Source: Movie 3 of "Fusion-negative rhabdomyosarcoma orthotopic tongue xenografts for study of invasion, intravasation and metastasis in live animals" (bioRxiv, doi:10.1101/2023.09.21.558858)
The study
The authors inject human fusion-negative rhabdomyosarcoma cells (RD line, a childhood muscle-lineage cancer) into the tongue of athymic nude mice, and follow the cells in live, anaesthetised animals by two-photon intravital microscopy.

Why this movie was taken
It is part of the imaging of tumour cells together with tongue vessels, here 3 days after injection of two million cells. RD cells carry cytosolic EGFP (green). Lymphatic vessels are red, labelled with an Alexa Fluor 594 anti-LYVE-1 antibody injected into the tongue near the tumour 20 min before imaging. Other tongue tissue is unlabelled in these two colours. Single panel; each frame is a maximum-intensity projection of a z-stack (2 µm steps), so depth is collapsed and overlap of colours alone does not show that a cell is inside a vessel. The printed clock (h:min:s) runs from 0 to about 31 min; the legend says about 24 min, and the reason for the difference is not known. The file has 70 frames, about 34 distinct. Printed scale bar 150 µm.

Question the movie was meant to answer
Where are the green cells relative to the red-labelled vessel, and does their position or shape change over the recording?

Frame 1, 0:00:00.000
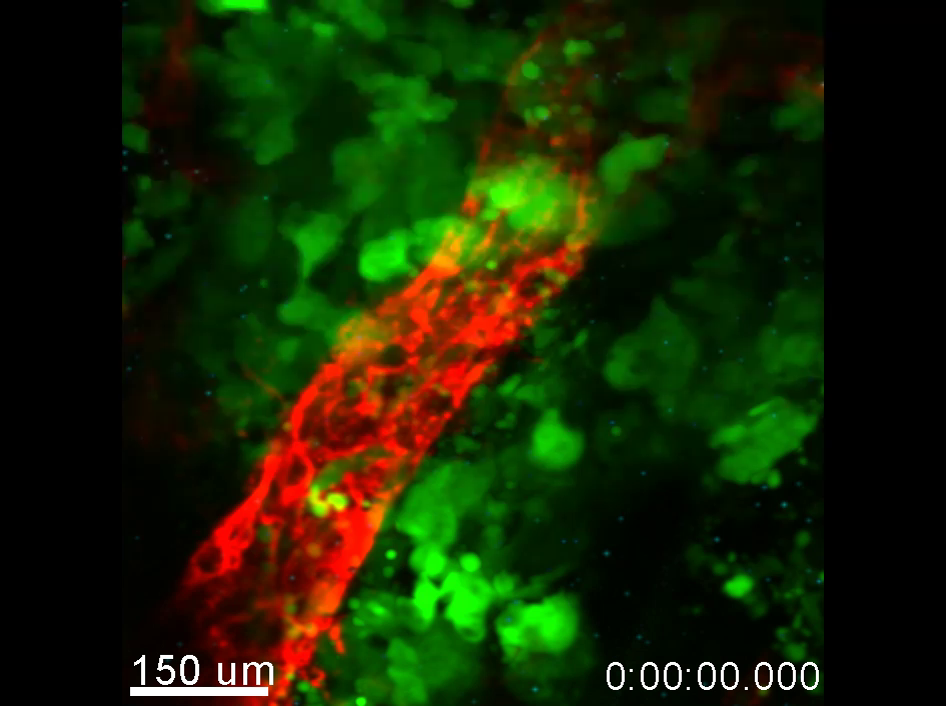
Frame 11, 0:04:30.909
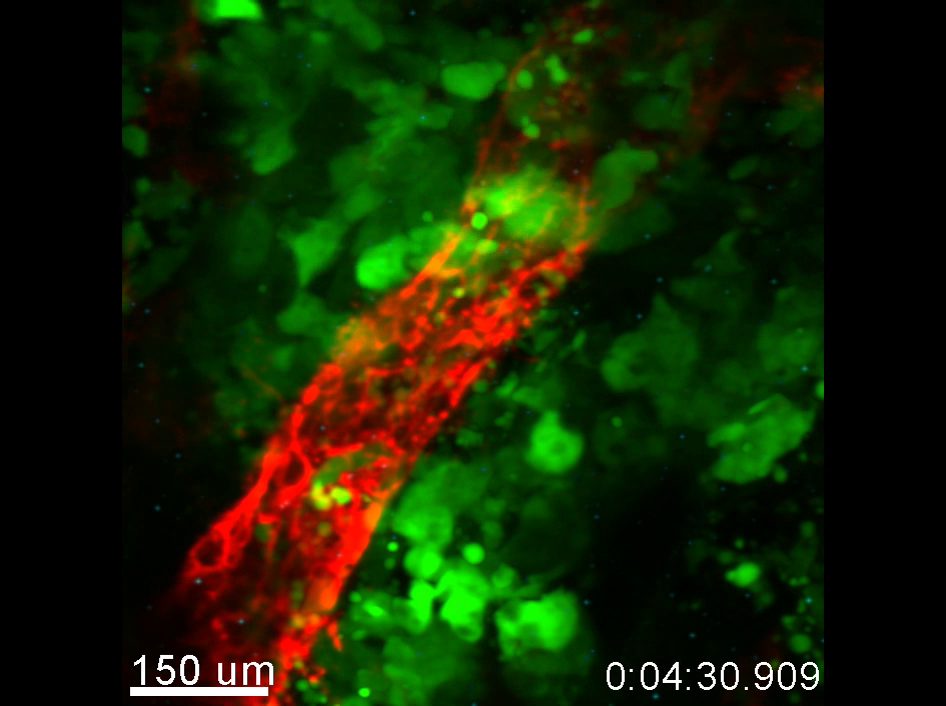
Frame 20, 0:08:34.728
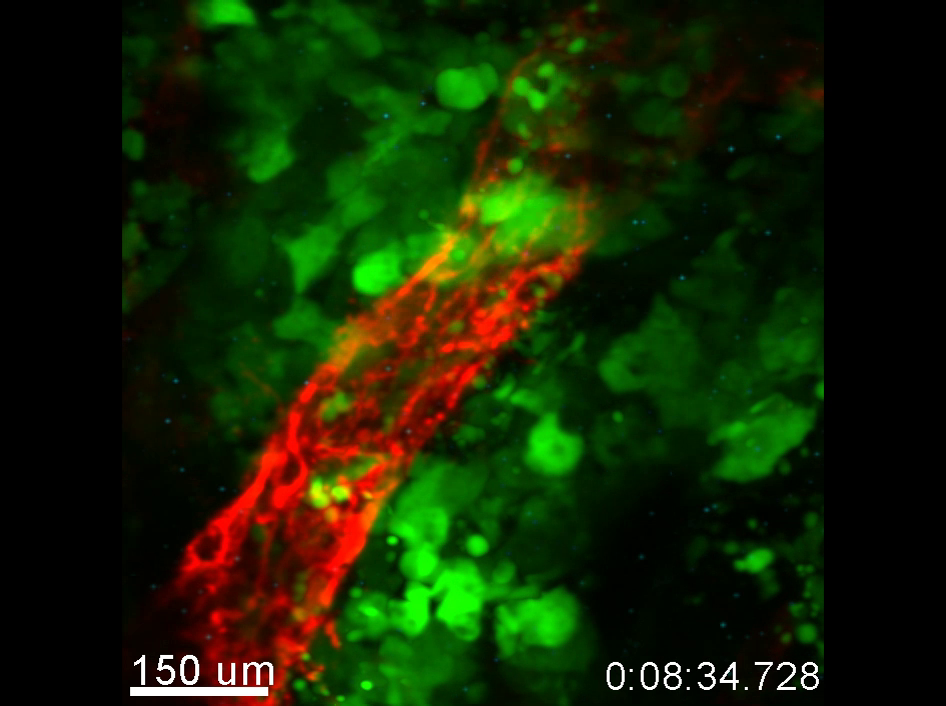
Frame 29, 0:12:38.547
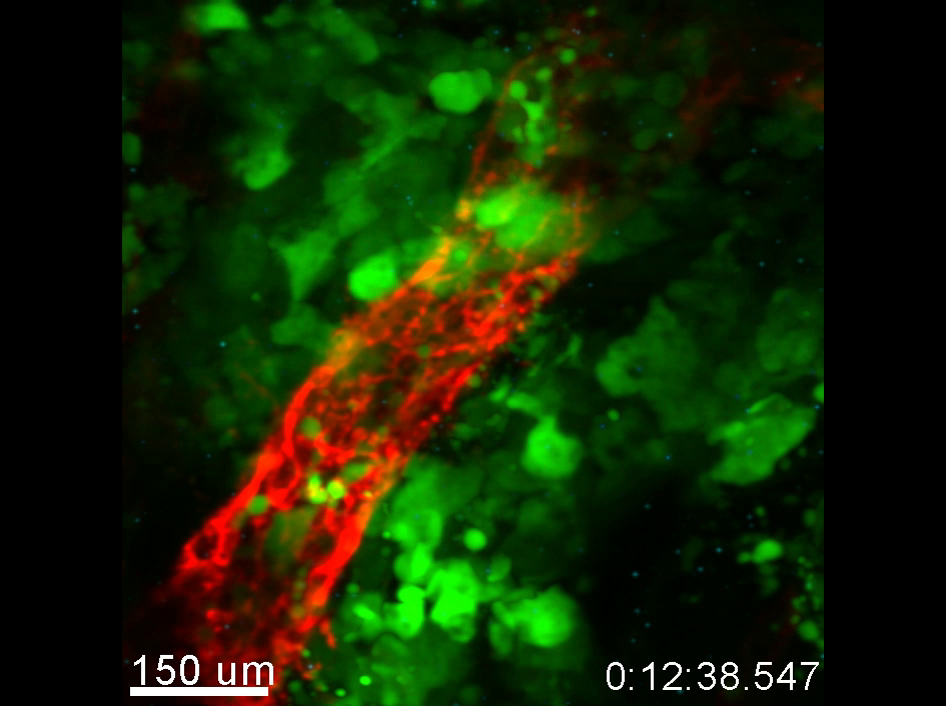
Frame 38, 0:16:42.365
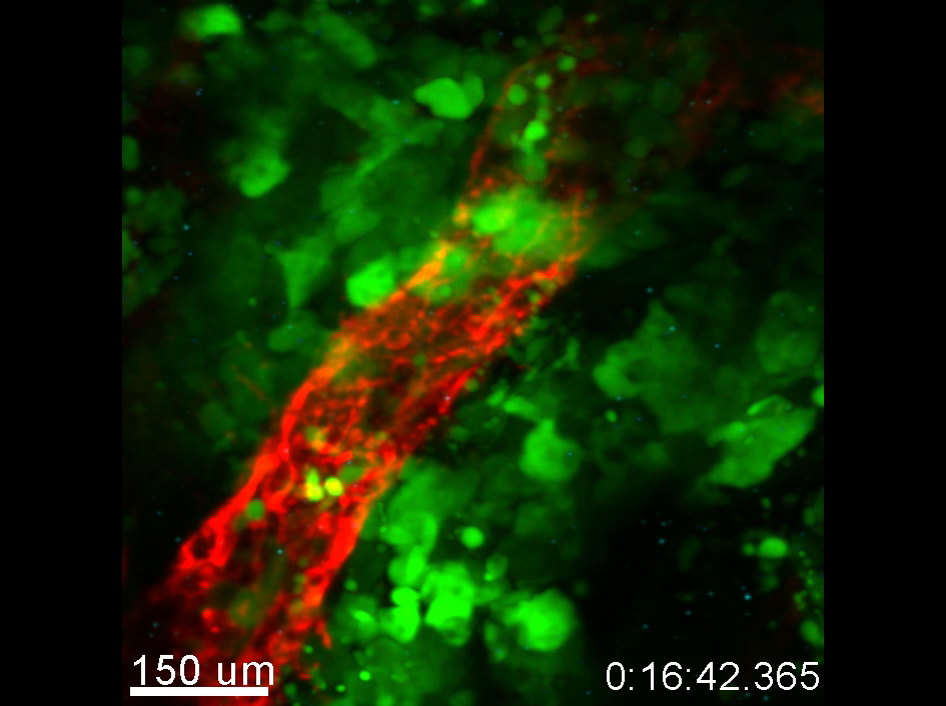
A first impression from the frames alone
One abrupt surge interrupts otherwise creeping transport. Bodies advance roughly 10 µm/min at first. Between 6:46 and 10:23 several things then change within a few images: small bodies leave their places, the wall cell vanishes, and a body nearly 100 µm long goes past the cluster at an apparent >100 µm/min before slowing. Simultaneous change at separate places suggests a flow or pressure pulse rather than independent crawling. Lymph in initial vessels is known to be driven by tissue movement and pressure, but nothing here shows the trigger.

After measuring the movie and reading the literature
Tumour cell enters lymphatic, transport briefly speeds up
In one tongue lymphatic vessel, green tumour material that had been creeping along moved downstream much faster for about four minutes, in the same minutes in which a tumour cell beside the vessel appeared to enter it, and then nearly stopped.

What could not be tested comes first: there is no lymph tracer, raw depth, faster sampling or second event, so flow, crossing and cause are inferences from one surge in one vessel.

A LYVE-1-positive lymphatic crosses the field, with RD tumour cells around it and round green bodies over it. At first a small bright body creeps at about 9 um/min by the printed bar, rising to about 20 by f15. Then, for about four minutes, the picture inside the vessel changes fast. A body about 100 um long appears in mid-lumen, passes a fixed cluster at about 100 um/min and slows to about 20. Two small bodies ahead of it probably moved 100 um or more in one image, but they are matched by position only. Afterwards two of two tracked small bodies sit almost still, one moving again later.

The surge is in the pixels. Image-to-image green change rises two- to three-fold in the vessel and stays flat outside. Stage shift and focus do not explain it; a larger jerk at f52 gives no such peak. Only 31 images are distinct, one per about 62 s, so four or five images carry it. The long body was not masked, so the peaks do not show that the whole contents moved.

The first reader needs correcting twice. The peaks run downstream rather than all at once, and the wall cell does not merely vanish: it leans on the vessel, overlies the red wall line at f18 and is gone from there at f20. Fig. 7G arrows follow one cell from outside, to inside, to mid-lumen, to the cluster. Brightness agrees only weakly and no waist was measured.

Passive carriage is the best explanation: the long body is too fast for crawling, while the attached cluster stays put. The trigger is unknown. Earlier acceleration of the small body argues against entry as sole trigger. Vessel width was constant, but lower-segment red dipped about 10% and returned, so a wall or depth change is not excluded.

The paper plots the single cell's journey and calls it intravasation and circulation; the passages read do not report the surge, speed, companions or arrest. Carriage of tumour cells in lymph is known (PMC11837973). What is left is one coincidence of apparent entry with fast transport; the four other movies viewed show no in-vessel traffic. The bar may be about two-fold too large, so ratios are safer than speeds.

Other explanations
1. Stage or focus jump: against, outside flat, shifts at most 1.3 px, focus steady, larger jerk at f52 gives no such peak. About 4%.
2. Mismatched small bodies across 62-s gaps: not excluded. If so, only one body surged. About 30% for the two small bodies; about 15% for the long body's path before f22, as its jump from f20 to f22 is unsampled.
3. Active crawling: against, over 100 um/min then near stop. About 5%.
4. Vessel contraction or filling: width changes by at most 2 px in f15-f27, but mean red of the lower segment dips from 154.6 (f18) to 139.0 (f24) and returns to about 152 (f31), so a wall or depth change accompanied the surge; sub-minute contractions and contraction elsewhere are invisible. About 20%.
5. Wall cell slid over or under the vessel, and the long body was another cell: not excluded by projection. About 25-30%.
6. External push (tongue, breathing, relaxing tissue pressure after the local 20-ul antibody injection): possible trigger, no record.
7. One pulse at all places at once (first reader): against, peaks run top to bottom; but part of that order is the long body itself passing.

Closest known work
NEAREST, opened: PMC11837973 (passages): live imaging of lung collecting lymphatics with leukocytes, clusters and metastatic melanoma cells carried in lymph flow. Same: tumour cells carried by lymph, seen live. Differs: collecting vessels of the lung, and in the passages read no cell entry coinciding with a burst. LEFT AS NEW: one instance, in a LYVE-1-positive tongue vessel, of creep, fast transport and arrest around an apparent entry.
PMC6440485 (passages): ear-skin dendritic and T cells patrol initial capillaries for hours and are passively carried only in collectors. Same: slow and carried phases. Differs: immune cells, place-dependent rather than a switch in time.
PMC13196212 (passages): transient 10-30 min openings of blood vessels with tumour-cell entry. Differs: blood, macrophage-linked.
PMC7650582 (opened, search words not found; abstract): tumour cells detected in lymph by flow cytometry.
PMC7763507, PMC11141778: search abstracts only; lymph moved by extrinsic forces and contraction; cell transit modelled in a contracting vessel.

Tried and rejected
Measurements against or not supporting my reading:
- Small-body and wall-cell trackers jumped to fixed structures from about f15-f18; those links were dropped, so no small body is tracked through the surge.
- A waist in the crossing cell at f18 was not found by threshold (thickness 48-52 px at the wall line against 50-57 px beside it; the large group overlaps). Squeezing is a visual impression only.
- The small body sped up at f8-11 (20 um/min) and f13-15 (23) before the crossing at f18.
- Integrated green of the wall cell is 220,000-359,000 at f4-13, falling steadily, because its outline merges with the group; f24 of the long body reads 261,000 because of the cluster. Brightness identity is weak.
- Mean red in mid-lumen falls from 139.7 to a low of 89.6 at f22 and partly recovers to 99.1; the lower segment dips about 10% at f22-24. The wall image was not constant.
- Upper-vessel red change was already rising from f4 (9.6) to f18 (18.7).
- Later smaller peak at f50 (mid green 11.4), with one body moving: transport did not stop for good.
Not run: peak measurement with the long body masked.

